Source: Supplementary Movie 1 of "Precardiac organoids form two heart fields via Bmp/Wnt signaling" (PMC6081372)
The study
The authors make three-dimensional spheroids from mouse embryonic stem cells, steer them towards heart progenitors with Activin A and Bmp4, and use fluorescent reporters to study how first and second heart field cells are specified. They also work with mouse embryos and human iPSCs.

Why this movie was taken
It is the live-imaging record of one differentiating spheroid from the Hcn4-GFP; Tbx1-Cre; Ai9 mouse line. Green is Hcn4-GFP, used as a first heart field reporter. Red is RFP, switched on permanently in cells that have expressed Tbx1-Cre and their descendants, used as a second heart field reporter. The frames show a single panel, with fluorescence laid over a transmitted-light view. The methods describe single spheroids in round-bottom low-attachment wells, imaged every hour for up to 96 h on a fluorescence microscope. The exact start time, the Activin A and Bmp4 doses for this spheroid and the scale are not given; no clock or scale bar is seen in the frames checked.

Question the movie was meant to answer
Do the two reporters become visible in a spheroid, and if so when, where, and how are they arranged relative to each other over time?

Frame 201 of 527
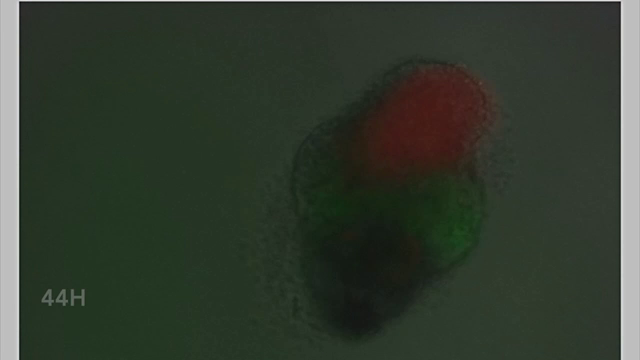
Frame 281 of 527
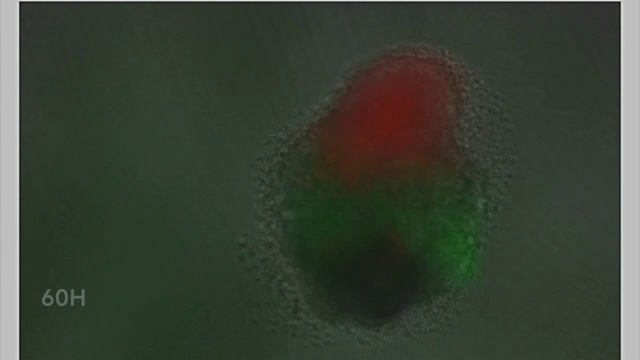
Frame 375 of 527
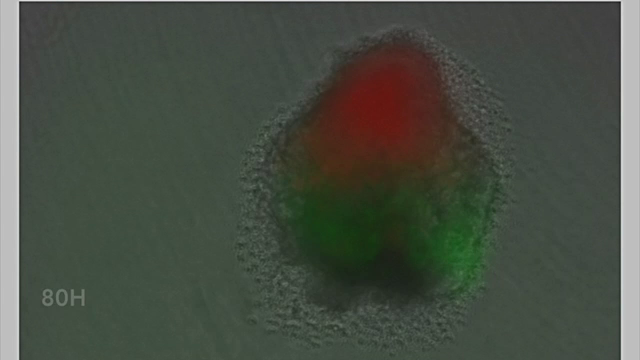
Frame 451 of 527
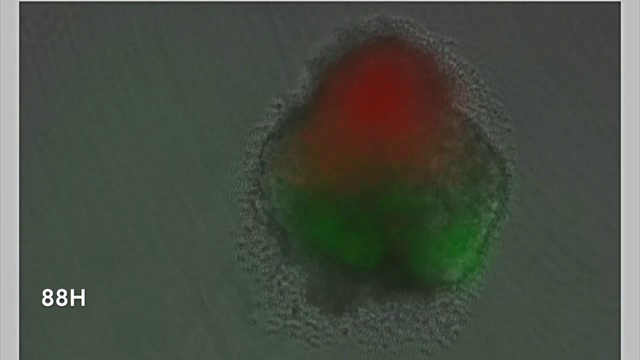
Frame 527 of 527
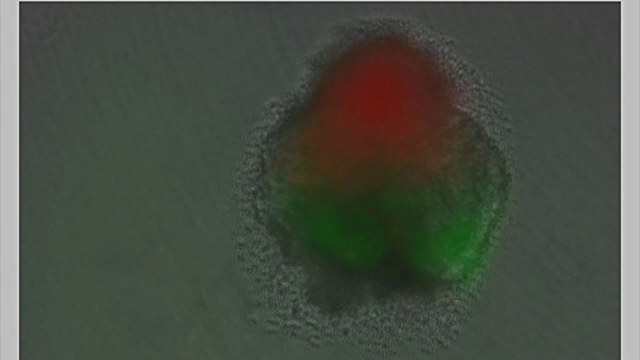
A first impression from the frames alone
The reporter border broadens with time instead of sharpening. Seen: a short border near 44 to 60 h becomes a wider mixed-signal zone by 80 to 88 h, after the RFP realignment, with RFP reaching down both flanks. Established: differential-adhesion sorting normally sharpens borders. Inference: cells may intermix late, Hcn4 may switch on in Tbx1-lineage cells as they differentiate, or new recombination may continue there. Hcn4 is not exclusive to the first field later in development, so late double-positive cells would not by themselves mean a shared early progenitor. Overlap in depth remains possible.

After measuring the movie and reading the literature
Red heart-field signal fades more gradually with time
In one mouse stem-cell spheroid the red heart-field signal fades more gradually towards its green neighbour as time passes, but the zone where both colours are seen stops widening early, and the movie cannot show whether cells mix or switch type.

No optical sections, cell tracks or second movie exist, so whether cells of the two heart fields mix, stack or change reporter cannot be tested. What can be tested is the shape of the signals in one spheroid, in 31 distinct hourly images (frames 278-428). The later frames are frozen.

One part of the finding holds. The red signal fades more gradually towards the green lobes: 51 px at first, 63 px at the end, in 13 of 13 border-facing directions. The dome's outer edge sharpens meanwhile, from 35 to 31 px, and heavy artificial blur failed to reproduce the longer fade. Focus loss is unlikely as the main cause.

The wider claim does not hold. The zone carrying both colours thickens from about 27 to 31 px between frames 278 and 303, then stays flat for 26 images. Strong co-signal does not rise over the whole period and falls somewhat after frame 303. Only the dimmest overlap grows, with its main step during an illumination drift. Red on the left flank is in place by frame 258, and its relative share on the right falls. Along the centre both feet stay put while the bright centres move apart.

My best reading, about 50%, is growth and reshaping of two neighbouring territories in projection, with a dim red shoulder. Thickening coincides with the end of a turn of the spheroid. Growth is not the whole answer: stretching image 278 to the later proportions gives a 56 px fade, about half the change, and little thickening. Red area above a fixed level grows by 34%, half-peak area by 11%, so dim red signal has been added. It may be sparse cells, overlying layers or brightening of cells already switched. New Tbx1-Cre switching is unlikely, since Tbx1 mRNA is low by days 6-7.

Local interspersion, about 25%, has support: Fig. 1f shows orange grain at the margin at 180 h and some at 144 h, and the day 7 section has scattered red cells and a few double positives, mostly in the green rim. My measures respond weakly to simulated mixing, so they do not exclude it.

The paper states that the complementary pattern is maintained and sets aside the rare double positives. It pictures the softer margin without measuring it. Graded or dual-history cells at the embryonic field interface are known (PMC5731822; PMC12811143). What remains new is a small measurement in one spheroid.

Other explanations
1. Turning or tilt of a curved interface. It is part of the main reading; about 35% that it alone makes most of the overlap. For: thickening coincides with the turn (frames 238-303), then stops; GFP spreads over the dark core. Against: the RFP slope lengthens for a further 25 images; the margin looks grainy in Fig. 1f.
2. Haze or focus, about 10%. For: illumination drifts from about frame 283 to 330; 6-10 px blur reproduces the thickness. Against: the free edge sharpens; 20 px blur raises the slope of frame 278 only 50->54 px and widens the free edge 33->41.
3. Local interspersion of the two cell types, about 25%. For: orange grain in Fig. 1f, scattered red cells in the day 7 section, growth explaining only about half the slope. Against: thickness flat after 303, strong co-signal not rising. Red/green texture correlation is -0.05 to 0.15, uninformative after compression.
4. Hcn4 starting in Tbx1-lineage cells, about 10%. For: RFP+ cTnT+ cells increase from day 7 to 9. Against: strong co-signal pixels do not increase.
5. New Tbx1-Cre recombination at the border, under 5%. Against: Tbx1 mRNA peaks near day 5 and is low by days 6-7 in the paper's qPCR, while this window is about days 6.3-7.7; a slow rise of already-switched Ai9 RFP remains possible.

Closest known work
Nearest: PMC6081372 (source, opened): same system, complementary fields, rare double positives, softer margin pictured at 180 h. What is left as new is only the measurement: a longer RFP fade with a two-signal zone that stops widening, in one spheroid.
PMC5731822 (opened, passages): live mouse heart tube; boundary cells with weak cTnnT and progenitor shape. Same: graded transition at the field border. Differs: embryo, other reporters, cell resolution.
PMC12811143 (opened, passages): Tbx5+/Mef2cAHF+ lineage at the heart-field interface becomes a compartment boundary. Same: dual-history cells at the interface. Differs: in vivo; proposed to limit mixing.
PMC8158918 (opened, passages): some atrial progenitors gradually join posterior first-field regions; other labels, in vivo.
PMC10348749: search listing only. PMC4017870 (Hcn4 dynamics): not openable, title seen only as a citation; Hcn4's later non-exclusive use is recalled, not checked.

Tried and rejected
Fixed-column sigmoid fits gave a left-flank widening of 48->104 px; the dome rotates and shifts left, so these exaggerate. Transmitted-light silhouettes suggested +48-56% area growth, but they miss parts of the dome and right lobe before about frame 298. My earlier statement that thickening keeps pace with tissue width is withdrawn: a width-only stretch leaves thickness unchanged. Weak sensitivity: synthetic mixing raises thickness only 26->29 px and mainly raises column scatter (6.6->17), which the movie does not show; shifting green into red by 10 px lifts overlap/union only 0.173->0.200 and leaves the stricter ratio unchanged. Negatives on mixing are therefore weak. The slope measure includes the dome's internal fall-off, so it is not a pure border width.

